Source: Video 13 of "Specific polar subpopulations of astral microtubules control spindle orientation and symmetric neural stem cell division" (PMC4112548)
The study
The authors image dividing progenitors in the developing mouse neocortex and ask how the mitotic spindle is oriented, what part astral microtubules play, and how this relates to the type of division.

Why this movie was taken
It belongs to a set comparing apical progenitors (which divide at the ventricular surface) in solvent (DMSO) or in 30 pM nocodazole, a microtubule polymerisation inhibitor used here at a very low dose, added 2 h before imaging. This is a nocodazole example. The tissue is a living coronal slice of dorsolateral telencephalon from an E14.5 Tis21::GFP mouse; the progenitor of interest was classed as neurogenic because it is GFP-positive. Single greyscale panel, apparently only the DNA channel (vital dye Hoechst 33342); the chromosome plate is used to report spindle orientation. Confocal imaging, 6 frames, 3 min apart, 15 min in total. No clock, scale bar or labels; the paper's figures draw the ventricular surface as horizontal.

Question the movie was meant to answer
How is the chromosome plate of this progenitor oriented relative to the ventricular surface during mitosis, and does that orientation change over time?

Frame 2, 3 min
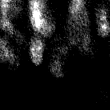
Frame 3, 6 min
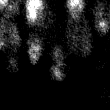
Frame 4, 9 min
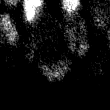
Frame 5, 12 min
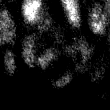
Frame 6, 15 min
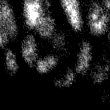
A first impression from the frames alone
Chromosome plate apparently tips just before anaphase, and anaphase does not restore the earlier orientation. Seen: an upright two-lobed rod at 6 min, a broad V lying nearly parallel to the surface at 9 min, and two parallel bars tilted about 30-40° at 12 min with a gap between them. Known: the plate is perpendicular to the spindle, and astral microtubules couple the poles to the cortex. Inference: the spindle lost its planar orientation late, then separated chromosomes at an intermediate angle. This could be overshoot and partial return, or a loosely tethered spindle. The optical section changed at 9 min, so the size and path of the turn are uncertain, and one treated cell cannot assign it to nocodazole.

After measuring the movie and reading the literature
Dividing brain progenitor's chromosome plate tips before separation
In one treated progenitor, an upright chromosome plate is steeply tilted by the time the chromosomes separate, as the paper already draws; the apparent overshoot at 9 min is uncertain because the imaging plane shifted in that frame.

Two things cannot be tested here: the plate's angle in three dimensions, and the spindle itself, since only one plane and DNA alone are supplied. All that follows is about one cell's projected angle.

That cell is a neurogenic apical progenitor in a brain slice given very low-dose nocodazole. Its chromosome mass is upright at 6 min (90°, 95% range 85-94), lies at 14° (1-28) at 9 min, and appears as two bars at 43° (31-57) and 34° (21-46) at 12 min. The net turn of about 50° is secure: the ranges do not overlap, and the neighbouring nuclei measured changed by at most 19° over the same interval. Duplicate frames and saturation were excluded.

The overshoot is not secure. The spotted neighbour drops from 63.5 to 13.3 grey levels at 9 min and returns, so the imaged depth changed. Other neighbours also shift by 12-19° in that frame, nearly as much as the apparent 24° return. The object is a chevron, poorly described by one axis, and the range for the V overlaps that of one daughter bar. A disc seen partly face-on would do this; in DMSO Video 6 a rod becomes a ring in one step. Against that, I found no upper arc. The V lies midway between the later bars, which favours one cell.

The simplest explanation is the known wandering of neurogenic spindles, with anaphase occurring at the angle then held. Repeat evidence is thin: 1 of 5 other movies, Video 2, shows a progressive tilt carried into anaphase without added drug; Videos 6, 10, 11 and 12 divide near upright. Loose astral tethering is untested here. A nocodazole effect is not supported: in neurogenic cells the paper finds 25.5 ± 4.1° against 22.7 ± 2.7°, not significant, n = 20 each, although Figure 6E suggests a small drop in astral fibres.

The source paper already shows the event. Figure 9D draws this cell with a vertical line, an oblique line and a deviation arc; by my reading its lines lie about 26° and then 39° from horizontal, so the return is drawn though not discussed in passages I read. One of 20 control tracks in Figure 1E peaks near 65° and comes back, and Figure 8 with its supplement draws deviations largest before anaphase. The nearest other paper opened links fewer astral microtubules to faster spindle rotation in organoids. Nothing secure is left as new.

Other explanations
1. The 9 min overshoot alone is a viewing effect: a disc seen obliquely at another depth, already near its anaphase tilt (about 60%). For: section change, bent shape, neighbours shifting 12-19° in that frame, rod-to-ring in DMSO Video 6. Against: no upper arc (interior 1.6-4.2 against 48 in the V), and the authors draw a tilt at -3 min.
2. Rod and V are different nuclei (about 7%). For: section change, crowded field. Against: similar segmented intensity, central position, authors' tracking.
3. The rod is not yet a finished plate, so part of the turn is prometaphase (about 10%). For: two lobes; frames 1-2 diffuse. Against: authors label -6 min metaphase.
4. Nocodazole-specific loosening (about 5%). For: Figure 6E shows slightly fewer apical/basal astrals in neurogenic APs at 30 pM than in control by eye. Against: no significant rise in variability in neurogenic APs and Video 2.
5. Whole-slice rotation (under 3%). Against: two neighbours change by at most 6° from frame 3 to 5; the far-right one changes by 15-19°, still far below 50°.

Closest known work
PMC4112548 (source; opened): same cell, same measure; nothing is left as new except an undiscussed and insecure overshoot. PMC12179144 (passages opened): Hedgehog activation lowers astral microtubules and raises spindle rotation in organoid radial glia; same principle, different perturbation, not an overshoot. PMC6959978 (passages opened): mouse epidermis, oblique anaphases corrected in telophase; it cites Haydar 2003 for metaphase rotation in vertebrate neuroepithelium; different tissue and later step. PMC4169663 (passages opened): review of misorientation and anaphase NuMA/dynein. PMC4058081 (term search returned no passage; abstract only). Haydar 2003 was not opened.

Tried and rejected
Full-ring reading of the V: no upper arc. Duplicated frames or saturation: none (smallest pairwise difference 18.2 grey levels; cell maxima 125-195). Whole-field rotation: too small, though neighbours move by up to 19°; my first statement that they simply stay upright was too strong. Intensity as proof of identity: weak, because depth changed. Video 6 frame 5 ring: PCA angle meaningless at aspect ratio 1.1. Drug comparison from Videos 10-12: captions and figure disagree, single cells. Some neighbour boxes are clipped by the image edge, so those angles are approximate.

